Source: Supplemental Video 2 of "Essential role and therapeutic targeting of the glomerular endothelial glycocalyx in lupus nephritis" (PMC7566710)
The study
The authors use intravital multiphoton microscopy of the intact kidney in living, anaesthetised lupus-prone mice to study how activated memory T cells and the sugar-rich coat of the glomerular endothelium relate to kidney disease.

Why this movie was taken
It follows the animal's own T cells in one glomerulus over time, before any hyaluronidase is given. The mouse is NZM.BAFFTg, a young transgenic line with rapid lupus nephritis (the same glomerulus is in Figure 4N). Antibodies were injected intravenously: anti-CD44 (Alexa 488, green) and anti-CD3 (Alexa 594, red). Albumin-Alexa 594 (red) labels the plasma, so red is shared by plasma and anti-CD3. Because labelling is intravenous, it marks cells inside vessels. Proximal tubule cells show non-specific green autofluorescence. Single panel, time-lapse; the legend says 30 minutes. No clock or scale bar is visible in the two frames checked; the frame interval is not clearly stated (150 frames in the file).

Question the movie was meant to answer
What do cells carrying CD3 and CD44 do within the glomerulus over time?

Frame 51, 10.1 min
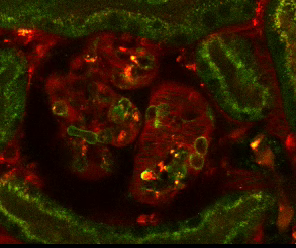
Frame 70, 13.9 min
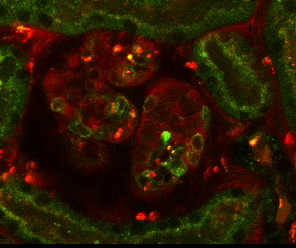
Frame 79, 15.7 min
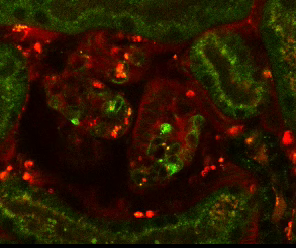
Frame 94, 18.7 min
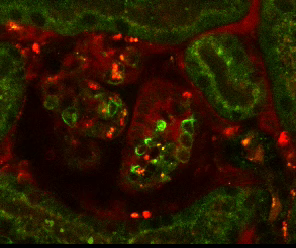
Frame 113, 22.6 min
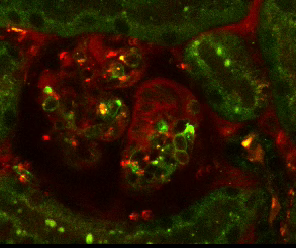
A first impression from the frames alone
A crawling leukocyte is drawn out from a CD44-rich tip, the body vanishes, and the CD44-rich body stays and opens into a ring around a dark interior. Frames: from about 8.5 min a cell's CD44 gathers at one pole. The pole moves off on a thin stalk (10.3 to 11.9 min), the cell body becomes a fan with a stub (12.7 min), and the body is gone by 12.9 min. The CD44-rich body stays at the clumps for over 10 min, becomes mottled, and by 25.6 min is a CD44 rim round a dark, cell-sized interior. Established: crawling leukocytes concentrate CD44 in a uropod, can leave membrane behind at the rear, and neighbouring cells can take up such membrane. Inference: either the tip was always a small separate cell serving as an anchor, or a uropod was torn off and its membrane passed to a resident cell, which would make that cell look CD44-bearing. The second reading would mean some CD44 rims in the tuft are acquired. The later ring favours a cell at this site but does not say where its CD44 came from.

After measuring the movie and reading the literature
A cell parts from its bright CD44-rich tip
In one event, in one lupus-mouse glomerulus, a white blood cell joined by a thin stalk to a very bright CD44-rich knob parts from it and disappears from view within one frame, while the knob stays and later looks like a ring; a single drifting focal plane cannot say whether the knob was a torn-off tail or a second cell.

What cannot be tested comes first. The movie has one drifting focal plane and no nuclear, cytosolic or donor-specific membrane marker. Cell versus fragment, and any transfer of membrane, are therefore open. The claim rests on one clear event in one movie; the one other testable movie opened shows none in the frames sampled.

What is seen: a white blood cell sits on the inner wall of a glomerular capillary lobe, outlined by anti-CD44. Its label sharpens at one pole (frames 35-43). By frame 62 a bright knob lies 22 pixels lower, joined to the cell by a thin stalk; a landmark in the cluster has not moved in that direction. In frame 64 only a stub remains on the cell. In frame 65 the cell is gone from the plane, while the knob keeps its signal (16,723 and 17,016). The loss is local, so a whole-frame focus change does not explain it. The knob moved and the body stayed, so this is not simply a cell crawling away from a stuck rear. Loss of the cell to flow is an inference.

Later the site shows a ring with a one-sided bright crescent. Part of this change occurs while neighbours look the same (frames 103-122), with integrated green falling 12%, or up to 23% if counted from frame 101. The clearest ring comes with a focus shift, and the field at frame 128 resembles frame 64 poorly (0.39). In Video 3, one capped cell looks solid or ring-like within a few frames. 'Opening' is therefore only partly supported.

My leading reading is a second cell with a CD44 cap (about 45%). A torn uropod is about 30%: the knob is small (roughly 2.4 to 3.8 µm), arises at the cell's own pole and nearly vanishes in another breathing position (frame 66), all of which count against a whole cell. Chance overlap with another cell is about 20%.

The passages read in the paper do not mention it; they describe rolling, homing and slow migration. Figure 4N, the still of this glomerulus, seems to include the knob. The nearest paper opened describes elongation and late uropod detachment in extravasating neutrophils; antibody-rich uropods are also captured by macrophages in vitro. What is left as new is one such parting inside a glomerular capillary. Injected anti-CD44 may have promoted capping. Frame timing is uncertain, since Methods and legend disagree. No frequency and no effect on cell counts can be claimed.

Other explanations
1. Torn uropod left as a nucleus-free fragment, with or without transfer: about 30%. For: it arises at the cell's pole, is small, brightest and shallow, and keeps its signal after the stalk breaks. Against: a cell-sized ring with a dark interior at the end; the tip moved rather than stayed behind. The transfer version is about 13%: antibody-rich uropods are captured by macrophages in vitro. Not tested here; no recipient is identified.
2. Chance overlap: the late ring is another cell brought in by drift, about 20%. For: f128 correlates only 0.39 with f64; the clearest ring comes with the focus shift; a dark profile lies just above the knob in f108-110. Against: the crescent keeps the knob's position, and change begins while neighbours still match.
3. Noise, saturation or splice: about 5%. Against: continuous over more than 80 frames, 0-16% near saturation, break local to one cell.
Antibody-induced capping as cause of the bright pole is compatible with all three readings and untested.

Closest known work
Nearest opened: PMC10431918 (passages). Extravasating neutrophils detach their uropods late and elongate; it cites Hyun 2012, which was searched for and not found. Same: cell stretched between body and rear. Differs: neutrophils leaving venules; the uropod is freed, not left behind.
PMC3022012 (opened, passages): antibody-rich uropods of Ramos B cells captured by macrophages. Same: labelled uropod. Differs: in vitro, rituximab, submicron puncta.
PMC5821889 (opened, passages): CD4 T cells migrating in glomerular capillaries; no passage on uropod, CD44 or tether detachment was returned.
Abstracts only: PMC11473597 (migrasomes), PMC13694715 (uropod de-adhesion), PMC4330908 (CD44-hyaluronan).
What is left as new: one parting of a stalked CD44-rich knob from a cell inside a glomerular capillary, with the knob retained.

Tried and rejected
- Flow of label from body to tip: the body box varies from 10,818 to 32,562 with breathing, so no conservation claim.
- Red/CD3 identity of the knob: albumin and anti-CD3 share red, and red is noisy under bright green.
- Second example at f23-50: a ring with a bright spot lifts off and is gone by f27; a bright body remains, becomes a crescent and fades by f48-50, without opening into its own ring. No stalk seen; candidate only.
- Upper-right bright object (f96-110) alternates in form with plane: supports a focus effect.
- The tracker jumped to other objects at f111 and from f128; those values were dropped.
- Landmark matching was poor in some frames (0.25 at f52, 0.44 at f58).
- Jump in knob area from 29 to 69 px between f55 and f56: depth change or contact with another object; not resolved.

